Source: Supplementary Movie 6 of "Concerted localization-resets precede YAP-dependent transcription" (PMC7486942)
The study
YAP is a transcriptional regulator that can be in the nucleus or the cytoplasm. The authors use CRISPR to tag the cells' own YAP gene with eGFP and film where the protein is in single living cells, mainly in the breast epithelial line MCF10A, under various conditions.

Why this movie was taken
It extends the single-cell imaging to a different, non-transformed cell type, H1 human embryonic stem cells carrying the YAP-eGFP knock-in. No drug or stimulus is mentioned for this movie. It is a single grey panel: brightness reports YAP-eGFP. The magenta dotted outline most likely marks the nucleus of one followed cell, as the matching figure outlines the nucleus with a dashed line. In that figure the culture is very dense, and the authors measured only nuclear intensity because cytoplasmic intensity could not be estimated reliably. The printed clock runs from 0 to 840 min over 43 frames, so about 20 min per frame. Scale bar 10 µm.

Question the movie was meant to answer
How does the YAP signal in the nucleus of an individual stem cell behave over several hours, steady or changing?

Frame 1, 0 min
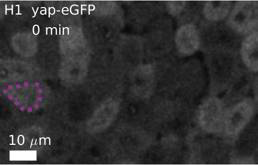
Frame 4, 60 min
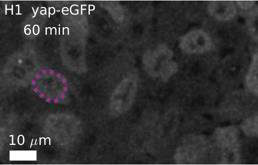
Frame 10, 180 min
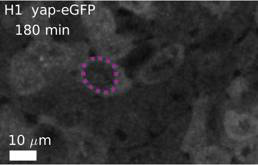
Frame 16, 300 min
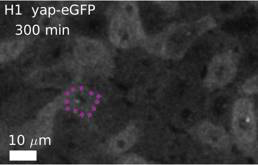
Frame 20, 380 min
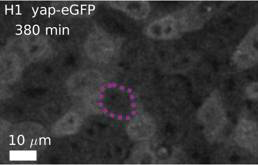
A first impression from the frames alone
A second, unselected cell appears to go through a similar nuclear YAP loss during the followed cell's first trough. Seen: the elongated central nucleus is YAP-bright at 20-60 min and dims through 120-180 min. If tracked correctly, it is the cell with a dark nucleus inside a brighter cytoplasmic ring at 240-280 min. By 320 min the cell in that place looks more evenly filled. Its trough overlaps and slightly lags that of the followed cell, while other neighbours stay YAP-bright. Inference: the first excursion may be a local event shared by two nearby cells rather than purely cell-autonomous noise. The notes saw this cell's dark nucleus but used it only as evidence that cells differ.

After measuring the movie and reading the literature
Two nearby stem cells dip in nuclear YAP
In one film of human stem cells, one neighbour of the highlighted cell clearly loses the regulator YAP from its nucleus about 50 minutes later, but a single such pair cannot show whether the cells share a cause or overlap by chance.

The deciding test, whether YAP traces correlate more at short distance than in shuffled pairs, could not be run on this small field. What can be said is that 1 of 5 other tracked cells (B) surely dips with the followed cell A, and one more (K) probably does.

The dip in B is real. B is followed without a break from 0 to 340 min. Its nucleus goes from about 60 grey levels, 1.24-1.34 times its surroundings, to 35-38, a dark disc inside a brighter rim at 180-280 min. The field does not dim with it. B half-falls about 50 min after A. It recovers only about 41% of its loss before leaving. D also dips mildly.

A shared cause is not shown. The paper describes frequent fluctuations in H1 cells and overlays many falling nuclei. In A's second trough, 0 of 5 neighbours dipped, four of them as near as or nearer than B had been at the first onset. In the MCF10A film the measured neighbour stayed bright while the followed nucleus fell. Yet my evidence for chance is also weak. A base rate using every track makes an overlap likely (0.59), but it counts the case itself; the tracks without A, B and K hold no deep dip in 22 cell-hours, which allows a chance anywhere from about 0.2 or less to 0.74. The difference between the two troughs is not significant (p = 0.44).

One feature keeps a local trigger alive. A dim cell beside B becomes lobed and is lost, and bright debris lies between A and B as both begin to fall. Apoptotic cells send ERK waves to neighbours, and calcium release or ATP lowers nuclear YAP in MCF10A. But those responses bottom out in about 15-25 min and mostly recover in 1-2 h, faster than B's dip. A cell beside the fragments stayed bright, and later debris had no effect on A. Death itself is unmarked, so cause and mechanism are untested.

The nearest paper is the source, which plots a trace matching A and pooled H1 nuclei without positions (Fig. 3g,h), with stills in Fig. 2f,g; its supplement has no H1 data. Sporadic YAP pulses are known in mouse ES cells. What is new is one unreported pair in one movie. I put chance at 55%, a shared local trigger at 35%, relay and artefact at 5% each.

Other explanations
1. Shared local trigger, possibly a dying cell, about 35%; no death, calcium or ERK marker, so untested. FOR: a dim cell beside B becomes lobed at 60 min and is then lost; bright debris lies between A and B and on B at 80-100 min, and bright grains appear nearby, as A and B fall. K may dip too. Apoptosis triggers ERK waves in MCF10A neighbours. Ionomycin, thapsigargin and extracellular ATP lower YAP N/C in MCF10A. AGAINST: those responses reach their minimum in about 15-25 min and mostly recover within 1-2 h; B half-falls about 50 min after A and stays low beyond 3 h. C, beside the grains, stays at 59-66 to its last frame (100 min). A's second trough has no such debris at onset, and debris at 720-820 min is not accompanied by a trough in A (56-58).
2. Direct A-to-B relay by contact or mechanics, about 5%. Closest approach (63 px) is at 180 min, after both have fallen.
3. Tracking swap, focus or display artefact, about 5%. Against: continuous track, visible rim, steady field. Debris inflates B's ring at 80-100 min.
4. Mitotic reset: no division of A or B seen in frames 1-18.

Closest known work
PMC7486942 (source, opened): nearest. Same H1 cells and same single-cell fluctuations. What is left as new: one unreported neighbouring pair with a roughly 50-min lag.
PMC10616176 (opened): sporadic nuclear YAP pulses in mouse ES cells (11% of naive, 36-51% of differentiating cells; 2.4-2.7 h). Same kind of event; no neighbour coupling in the passages read.
PMC11308913 (opened): apoptosis-induced ERK waves in MCF10A neighbours. Same idea of a death trigger; reads ERK, not YAP.
PMC8767199 (opened): live YAP in mouse embryos, mitotic reset; no shared dips in passages read.
PMC9499537 (abstract only): ERK waves from apoptotic cells in colon monolayers.
No direct report of spatially coordinated YAP fluctuations was found. Manning et al. 2018 (Yorkie fluctuations) was not found or read.

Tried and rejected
Global focus, illumination or bleaching: steady field percentiles in the first trough, slow rise later. Repeated frames: none. Tracking swap: continuous overlays. Lagged correlation as proof: rejected. Base rate as proof of chance: rejected as partly circular; without A, B and K it is 0 dips in 22 cell-h. Contrast of first and second troughs as a refutation: not significant, p = 0.44. Pair correlation against distance: not possible here. Positive control: the method recovers A's two troughs in the shape of Fig. 3g. Movie 4 viewed only.

